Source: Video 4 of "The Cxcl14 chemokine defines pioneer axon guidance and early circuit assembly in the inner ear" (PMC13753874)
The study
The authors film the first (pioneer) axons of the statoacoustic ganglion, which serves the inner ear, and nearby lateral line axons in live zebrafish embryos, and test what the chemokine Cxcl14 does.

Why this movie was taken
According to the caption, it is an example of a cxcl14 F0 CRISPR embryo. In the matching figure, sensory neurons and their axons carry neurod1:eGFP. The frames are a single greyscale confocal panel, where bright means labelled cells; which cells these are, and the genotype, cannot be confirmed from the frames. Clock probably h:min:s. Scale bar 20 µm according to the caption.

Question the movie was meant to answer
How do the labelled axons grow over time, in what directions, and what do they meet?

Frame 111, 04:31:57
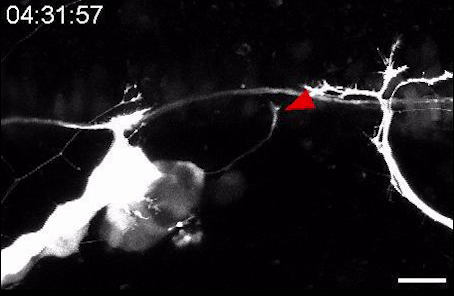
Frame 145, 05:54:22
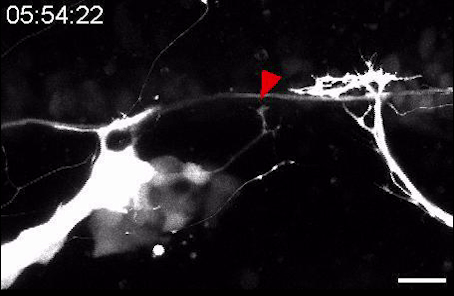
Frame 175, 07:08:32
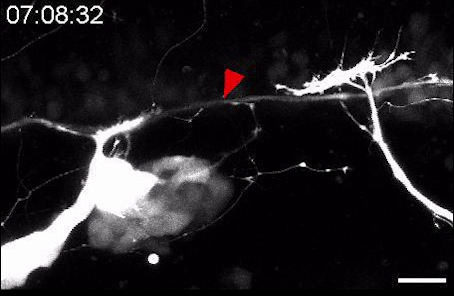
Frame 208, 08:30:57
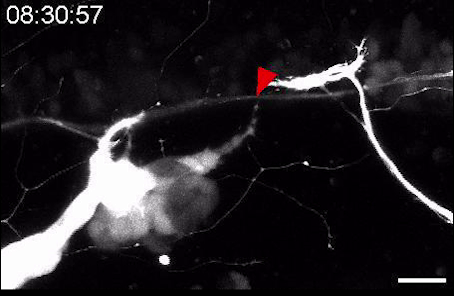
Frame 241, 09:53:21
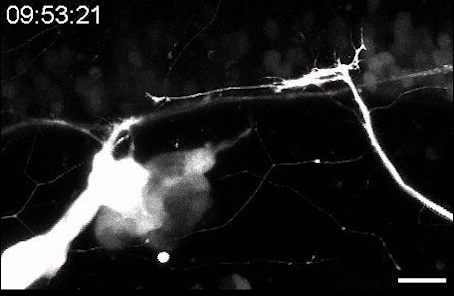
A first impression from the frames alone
The arrowed axon gives ground after each close approach of the second cluster's arm, as in contact repulsion. Three approaches can be read together. (1) At 05:13-05:29 the arrowed tip sits at the tract within a few micrometres of the arm's end. By 05:54 it has dropped below the tract and a gap separates the two. (2) At 06:35-06:52 a thin extension of the arm comes within a few micrometres of the rejoined tip. By 07:08 the arrowed axon points away from it along the tract and the extension is slightly shorter. By 07:25 the turned part is gone. (3) At 08:06-08:55 the arm's new axon passes this spot, and the upright segment of the arrowed axon is lost by 09:12. The earlier notes explain these losses as weak adhesion to the tract. Repeated retreat after axon-axon approach suggests instead that the pair repel each other, although the study expects the ear pioneer to meet the posterior lateral line axon. Inference: Cxcl14 loss might change the outcome of that meeting, not only the path to it. Three events in one projected view could be coincidence, and the arrowhead hides part of the tip.

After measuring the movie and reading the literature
Ear axon lets go; repulsion is not shown
In one zebrafish embryo a misrouted ear axon lost its grip on a nerve tract around two of three close approaches by a neighbouring nerve's growing arm, but it first stayed beside that arm for about 50 minutes and in the other approach it held on and grew, so the film does not show that the two repel each other.

The decisive tests, three-dimensional tip distance and removal of the second cluster, cannot be run on this file, and the one test that could be run did not reach significance after correction. Repulsion is therefore not shown.

An ear pioneer axon that has grown off course climbs to the hindbrain-side tract and meets the forward-growing arm of the second cluster, probably the central projection of the posterior lateral line. The first reader saw three retreats after three approaches. Loss of hold is real around two of the three. In the first, the tip sits 3-7 µm from the arm for about 50 min (frames 118-138), lets go once and returns, then leaves while the arm hardly moves. In the second, the axon re-attaches as the arm extends towards it and holds with the arm 5-7 µm away; its turn is growth along the tract, and the turned part vanishes when the arm is more than 10 µm off, as another thin process arrives. In the third, the tip lets go, returns, and is finally lost as the arm's new axon passes. A neighbouring thin axon keeps its contrast, so this is not bleaching.

Some measurements lean towards repulsion. With the tip near the tract, retreats follow 4 of 13 steps with the arm near and 0 of 12 with it far (Fisher p 0.10; partial rho -0.29, shift p 0.06). Where arrowheads do not hide the arm, this is 2 of 9 against 0 of 12 (p 0.17). The upright segment also recovered brightness before its final loss, against simple withering. One hand-tracked axon cannot settle it.

Other movies are mixed. Contact is held for about four hours in Video 2; Video 1 holds but is too short to contrast; Video 6 shows slow disassembly. In Video 5, a second crispant, one ear axon touches a lateral line branch for about 45 min and then withdraws.

The paper covers most of this: crispant pioneers constantly extend and retract, contacts with lateral line axons form in both genotypes and last longer in crispants, and such contacts may be inhibitory and separate the circuits. Its figures could not be viewed. Inhibition between sensory axons is also proposed or shown elsewhere. Unstable exploration with weak hold is the best reading (about 60%); repulsion by the arm stays possible (about 15%).

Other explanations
1. Contact repulsion by the arm (about 15%). For: the near/far lean; event 3's final loss coincides with the arm's axon passing; in Video 5 one ear axon touches a lateral line side branch at 146-156 and then withdraws. Against: about 50 min side by side; order of event 2; about 4 h joined in Video 2. A thin lower axon in this movie reaches the lateral line nerve at 188-198; its tip then dims or falls short at 201 and later, so it is neither clear support nor a clear counterexample.
2. Slow, normal disassembly of a transient contact (about 15%). For: Fig. S1 legend and Video 6; dwell then leave. Against: here it takes about 1 h, and true contact is not shown.
3. Interaction with the thin process that arrives along the tract at 171-181 (about 5%). One event only.
4. Focus, bleaching or other loss of view (about 5%). Against: a nearby thin axon keeps its contrast. Not excluded: local movement of the tip out of the imaged depth.

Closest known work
Nearest: PMC13753874 (source paper, opened): same axons, retractions, contacts, and the idea of inhibitory transient contacts. Left as new: only the timing of this one axon relative to the arm, which is inconclusive.
PMC10112896 (Galindo et al. 2023, passages read): ablating one fly sensory axon class lets another invade its region; differs in animal, ablation and end-point anatomy.
PMC2805760 (O'Brien et al. 2009, passages read): zebrafish trigeminal axons compete for territory, and regenerating ones avoid former territory; it cites Sagasti et al. 2005 on repulsion between sensory arbors (not opened); differs in being skin arbors.
PMC4566076 (abstract only): mouse spiral ganglion process retraction and Sema3F; repulsion by target region, not by another axon.
PMC10651105 (abstract only): same pioneers, neuroblast assembly.

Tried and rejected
Automatic arm tracking missed thin extensions and was blocked by arrowheads; replaced by hand digitising. The raw distance-retreat correlation (rho -0.40) was not accepted because closeness to the arm and to the tract go together. Bleaching or general defocus as the cause of the final loss was rejected from the steady lower axon. Simple withering before the arm passes was dropped as a strong argument, because contrast recovered at 198-211. Tract contrast after 211 is unusable, as the bright arm axon enters the window. The lower thin axon and Video 1 were dropped as clear counterexamples. Literature searches gave no direct test of this pair.

